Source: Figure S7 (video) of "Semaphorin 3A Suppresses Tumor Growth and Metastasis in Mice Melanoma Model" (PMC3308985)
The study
The authors ask what semaphorin 3A (Sema 3A), a secreted protein first known as an axon guidance molecule, does in melanoma. They use B16F10 cells, a highly metastatic mouse melanoma line, and "clone 2", a stable B16F10 line overexpressing human Sema 3A, in culture and in mice.

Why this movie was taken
It is one of three time-lapse wound assays: control B16F10 cells, clone 2 cells, and (this movie) control B16F10 cells given conditioned medium collected from clone 2. A confluent monolayer was wounded, then imaged on a Nikon time-lapse microscope every 10 min for up to 18 h. Single grey-scale panel, apparently transmitted light; no fluorescent marker is mentioned. The cell-free band across the field is the wound, with the monolayer on both sides. No clock or scale bar is printed; magnification is not stated for the movie. The file holds 162 frames, about 108 of them distinct, so some are repeats.

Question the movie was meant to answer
How do control B16F10 cells at a wound edge behave over 18 h in medium conditioned by Sema 3A-overexpressing cells?

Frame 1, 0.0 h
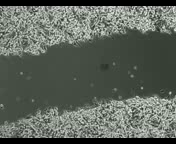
A confluent sheet of B16F10 mouse melanoma cells has just lost a strip of neighbours, so cells along both margins now face open substrate. In other wounded cultures, such cells polarise toward the space: Rac and Arp2/3 drive actin-rich lamellipodia, integrins form new adhesions, and myosin pulls the body forward. Melanoma cells often hold their neighbours loosely, so they may advance individually as well as in a sheet, and division over 18 h could add to closure.

The experiment asks whether what clone 2 secretes can alter this response in control cells. In other cells, Sema 3A binds neuropilin-1 with plexin-A co-receptors, weakening integrin adhesion and remodelling actin, which collapses growth cones. Here it would probably restrain migration, although conditioned medium carries other factors too, and this movie must be compared with the untreated control.

At this moment the cells have barely begun to respond, if at all. They remain densely packed up to two ragged margins, with no broad protrusions resolvable at this magnification, and the wound between them spans roughly half the imaged height. The few small, rounded, refractile bodies in the gap are probably cells or fragments dislodged by wounding; none looks spread on the substrate.

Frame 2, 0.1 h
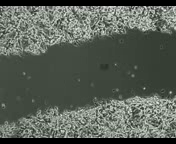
The margin cells have not yet advanced: both edges of the sheet keep the same contours, notches and bulges as at the start. That is expected after one imaging interval of about ten minutes. In other wounded cultures, calcium and kinase signals and the first actin ruffles can arise within minutes, but building adhesions and hauling cell bodies forward takes longer. Any such early signalling would be invisible here, so this stillness says nothing yet about Sema 3A.

The small refractile bodies in the wound do move, but unevenly. Several have shifted a short way in roughly the same direction along the gap, while others have barely moved. This shared, passive-looking drift, without spreading or change of shape, supports the earlier reading that many are loose cells or fragments carried by the medium, rather than migrating melanoma cells. Those that stay put may be resting on, or weakly attached to, the substrate.

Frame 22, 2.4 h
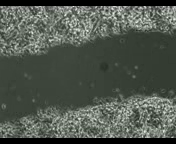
The margin cells seem to be loosening, but neither front has advanced in over two hours; on average the wound is as wide as at the start. In the untreated companion movie the gap has also narrowed by only about 3% at this time, so the early stall is probably an ordinary lag while cells build adhesions, and says little about Sema 3A. Along the lower margin, the front cells lose their crisp, refractile look and form a paler fringe, probably by flattening, although a softer focus contributes. Elongated cells tilted toward the gap in the upper sheet were already there at the start.

One rounded body lying just off the lower margin joins it from about 1 h and is drawn into a narrow wedge by 2.0 h. It may be a dislodged cell that attaches and spreads beside its neighbours, or a margin cell reaching out to it. Most bodies farther out settle after a small early drift, and none clearly spreads.

Inside the lower sheet, two patches a few cells across darken, one by 1 h and the other by 2.4 h, yet stay brighter than bare substrate. Cells there have probably flattened or moved apart, so the sheet is reorganising behind its still front.

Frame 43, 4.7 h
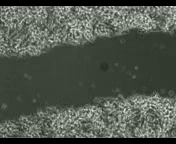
The melanoma cells are motile inside the sheet but turn little of that movement into wound closure: the gap is only about 3% narrower than at the start. Behind both margins the cell pattern keeps rearranging: diagonal files develop behind one stretch of the upper edge, and curved, whorl-like arrangements appear in each sheet by 4.7 h. The lower whorl lies where one of the thin patches had opened, and that patch is beginning to fill again. Crowded, elongated cells probably align as they slide past one another, so the stalled front does not reflect general paralysis.

The edge changes are local. The sharp step in the upper margin softens into a slope from about 3 h, as cells fill the notch, probably by spreading or small lateral moves. Along parts of the lower margin, textured cell bodies occupy the former pale fringe, a gain of about a cell's width at most. The wedge-shaped process seen earlier persists but has not led a column of cells outward.

In the untreated companion movie the gap has narrowed by about 14% by this time, so a lag normal for this line no longer explains the stall fully. Weak substrate adhesion or unstable protrusions, as Sema 3A might cause, would fit, as would another factor in the medium. The loose bodies away from the margins still do not spread.

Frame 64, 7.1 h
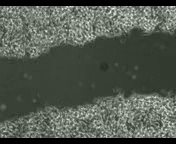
The melanoma cells are reshaping their margins more than advancing them, and the wound stays almost as wide as at 4.7 h, with about 94% of the starting gap open. Along the lower margin, a pointed projection persists until about 6.3 h, then subsides into a smooth, shallow arc by 7.1 h, while a gap opens beside a neighbouring process. In the upper margin, a notch deepens from about 5.5 h next to a smooth, curved rim. Front cells are probably pulling tangentially on one another, through actomyosin tension or by aligning along the edge, so protrusions are balanced by retraction. Edge tension alone is an ordinary feature of wounds, but the untreated companion wound is already down to about two-thirds of its width, so something here keeps protrusions from holding. Weak substrate adhesion under Sema 3A would do so.

Behind the front, the whorls seen at 4.7 h loosen, and the two thin patches in the lower sheet largely refill. Neighbouring cells probably spread or move into them, so cells keep exchanging positions.

Two ring-like bodies beside the lower margin lose their sharp outlines, and one comes to abut the sheet. They may be attaching or shifting focus; most other loose bodies stay unspread.

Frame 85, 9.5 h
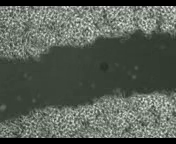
The melanoma cells are now edging into the wound, but slowly and unevenly: over 2.4 hours the gap loses only about 3% of its starting width, less than a cell's width on average and about one at the most active places. In the upper sheet, a small pointed group pushes out by about 8.3 h and blunts by 9.5 h while keeping its ground. Farther along, the notch becomes shallower and its smooth rim breaks into lobes. The smooth arc on the lower margin likewise roughens from about 8.7 h, and fine strands appear in the gap beside the neighbouring process by 9.5 h. Tangential tension has probably eased locally, letting individual cells protrude, though no leader cell or detached migrant is evident.

Behind the fronts, elongated files give way to a finer, more even texture, and a dark seam in the upper sheet closes. Crowding, division or cell rounding could explain this; focus may contribute, and no division is resolvable.

Slow but retained advance argues against complete arrest of motility. Yet about nine-tenths of the gap is still open, whereas the untreated companion wound has closed by more than half, so restraint by something in the medium is likely. The isolated bodies still do not spread.

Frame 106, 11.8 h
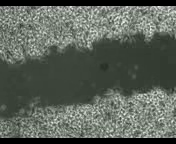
The melanoma cells are switching from reshaping their margins to pushing out in small groups. In the upper sheet, the lobes seen at 9.5 h sharpen into blunt, finger-like clusters from about 10.6 h, and by 11.8 h several stand a cell's width or more ahead of the clefts between them. In the lower sheet, one mound grows steadily outward, while fine strands on another stretch, visible by 10.2 h, become a small projecting cluster where a loose body had lain. The smooth stretch between them barely moves.

Front cells with stable adhesions probably pull close neighbours along, while weak melanoma cell contacts and local edge tension leave intervening cells behind. Crowding from division could also push, though no division is resolvable.

The gains are mostly kept, yet the wound is only modestly narrower. The conditioned medium therefore does not block protrusion; if Sema 3A restrains these cells, it does so partially, or its effect may be waning. Most isolated bodies still fail to spread.

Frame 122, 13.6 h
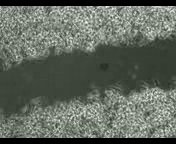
The melanoma cells are now turning separate small groups into a broader advance, and the wound narrows faster than in any earlier interval, by about 6% of its starting width per hour. In the upper sheet, lagging cells fill the clefts between the lobes seen at 11.8 h. By 12.7 h, one lobe curves toward its neighbour around a small cell-free pocket, which remains only as a dark spot within the sheet at 13.6 h. In the lower sheet, the smooth stretch that had lagged roughens and moves forward from about 13.0 h, while a rounded cluster grows out beside it.

Cells already attached ahead probably pull their neighbours forward and release the tension that kept those stretches straight; crowding from behind could contribute. Fine slanted strands lengthen ahead of the lower mounds from 12.2 h and may be thin protrusions, although compression could exaggerate them.

This broader gain argues against a fixed, complete block. Restraint is still plain, because the untreated companion wound has just closed while about 70% of this gap remains open. The main difference so far is a delayed start, together with a slower advance. The paired bodies in mid-wound still do not spread.

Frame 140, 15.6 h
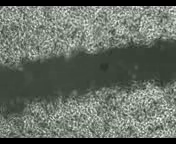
The melanoma cells keep advancing as a connected front, somewhat more slowly than in the previous two hours, mainly because lagging groups catch up with those already ahead. In the lower sheet, the cleft between two mounds shallows by 14.3 h and is filled by about 15.0 h. Textured cell bodies then occupy much of the ground where the slanted strands had lain. That supports the strands being thin protrusions that the bodies followed, although compression could mimic some of their striping. In the upper sheet, one leading lobe barely moves while cells on both sides draw nearly level, softening its steep flank into a slope.

Protruding cells probably gain traction beside neighbours already anchored ahead, while edge tension slows the most advanced points. Advance is still uneven: a stretch of the lower sheet trails behind the rest, although compression sharpens the step between them.

Both sheets contribute, the lower one more, yet over 60% of the original gap remains open. The conditioned medium permits sustained, cohesive migration but not the closure that untreated cells in the companion movie had already completed by about 13.5 h. The paired bodies remain unspread as the front nears them.

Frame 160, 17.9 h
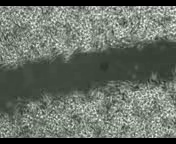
The melanoma cells now close the wound mostly from the lower sheet, whose front gains up to about a cell's width or a little more, while the upper sheet nearly stalls. Overall closure slows to about 2% of the starting width per hour. Compression makes the fronts appear to move in steps about two cells wide, so part of the upper stall may be exaggerated. Much of the trailing lower stretch is filled by 16.8 h, so lagging cells again catch up with neighbours already anchored ahead. Farther along, the lower edge creeps forward and a narrow, spiky group stands out by 17.6 h, probably newly protruding front cells, although compression may exaggerate its strands.

In the upper sheet, one lobe sharpens into a point and holds its place while its neighbours level off. Edge tension or weak traction probably limits it, because protrusion there does not yet draw the margin forward.

After nearly 18 h close to three-fifths of the original gap remains, with no widespread scattering. The conditioned medium therefore permits slow, cohesive migration, and its early loss of pace argues against a simple, steady recovery from an inhibitor that is running out. The paired bodies stay unspread even beside the advancing front, consistent with poorly attached or dead cells.

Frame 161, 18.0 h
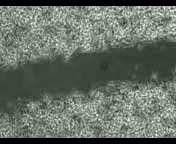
The melanoma cells make no measurable advance in this last interval of about ten minutes. The pointed lobe of the upper sheet, its neighbouring slope and the spiky group on the lower margin all keep their places. At the pace of the past hours, roughly a cell's width in two hours or more, a front would move too little to resolve here, so this stillness does not show that migration has stopped. Fine texture behind the upper margin does shift, probably because crowded cells still jostle, though compression could produce much of it.

The movie therefore ends with a wound still open along its whole length, after a long lag and then slow, uneven but largely cohesive advance. Control cells in this conditioned medium can protrude and migrate, but the same line without it closed its wound hours earlier in the companion movie, so this slowness is probably not its normal pace. Weakened adhesion through neuropilin-1 and plexin-A could explain the delay, but the movie cannot separate Sema 3A from other secreted factors or from medium depleted by the cells that conditioned it.

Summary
Wounding frees margin cells of a B16F10 sheet to protrude onto open substrate. Closure needs protrusions to adhere and pull cell bodies, while neighbours follow and edge tension resists. Those mechanisms are known from other cultures and are not resolved here.

For about 7 h the sheets barely advanced, and 94% of the gap was still open. Cells still moved within them: two thin patches opened in the lower sheet by 1-2.4 h and refilled, and files and whorls formed by 4.7 h and later dissolved. Margins changed shape and some projections subsided. By 9.5 h the gap had narrowed by about a tenth. From about 10.6 h small groups pushed out and kept their ground, and lagging neighbours then filled the clefts, so separate lobes became a broader front. Closure was fastest between 11.8 and 13.6 h, about 6% of the starting width per hour, then slowed to about 2% after 15.6 h, when the lower sheet did most of the work. At 18.0 h close to 60% of the original width remained open. Cells advanced mainly as connected groups. Bodies isolated in the wound never clearly spread, although a few touching the margins may have joined it.

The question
In clone 2 medium, control cells at the edge stay nearly stalled for hours, then migrate slowly, unevenly and cohesively. The frames at 0.0, 4.7 and 9.5 h show the lag; those at 15.6 and 18.0 h show the later, incomplete closure.

The companion movies show that this is slow for the line. The untreated B16F10 gap also barely changes for 2.4 h, but falls to 86% of its width at 4.7 h, 64% at 7.1 h and about 40% at 9.5 h, and is closed by about 13.5 h. Clone 2 cells start later still, at about 11-12 h, and leave roughly 65% open. The conditioned medium thus comes close to the clone's own defect, with a longer lag and a lower speed but no complete block.

This fits a secreted inhibitor such as Sema 3A acting through neuropilin-1 and plexin-A, whose signalling inactivates beta1 integrin and collapses actin in other cells (PMC6387194). In breast cancer cells, Sema 3A slowed scratch closure on dense matrix but speeded it on sparse matrix (PMC5274681), so the effect depends on context. Each condition is one wound, and other secreted factors or depleted nutrients could contribute. Conditioned medium from parental cells, and Sema 3A depletion, must decide.

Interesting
1. Most closure comes in the second half, then slows again. Waning of the medium is a weak explanation by itself, because clone 2 cells, which should keep secreting Sema 3A, also begin late and the pace here falls after 13.6 h. Cells may adapt or crowd before advancing. I am confident of the late start but not the cause, and compression makes the fronts appear to move in steps. Refresh the medium midway, deplete Sema 3A from it, and compare front speed over time.

2. The sheets cover more ground without thinning during the advance; the early thin patches had already refilled by about 9.5 h. Division may supply cells, or crowded cells may relax outward. My confidence is low to moderate, because individual cells and divisions are not resolved and focus changes the texture. Count labelled nuclei, use EdU, and block division with mitomycin C.

3. Whorls and files form while the front is stalled, one whorl where a thin patch had opened, and are gone by 9.5 h before the main advance. Cells may first slide along one another and into gaps, then redirect movement outward as edge adhesions stabilise. I am fairly sure the patterns are transient, but the link to advance is a guess. Track nuclei at higher magnification, map velocities, and image paxillin with and without Sema 3A.

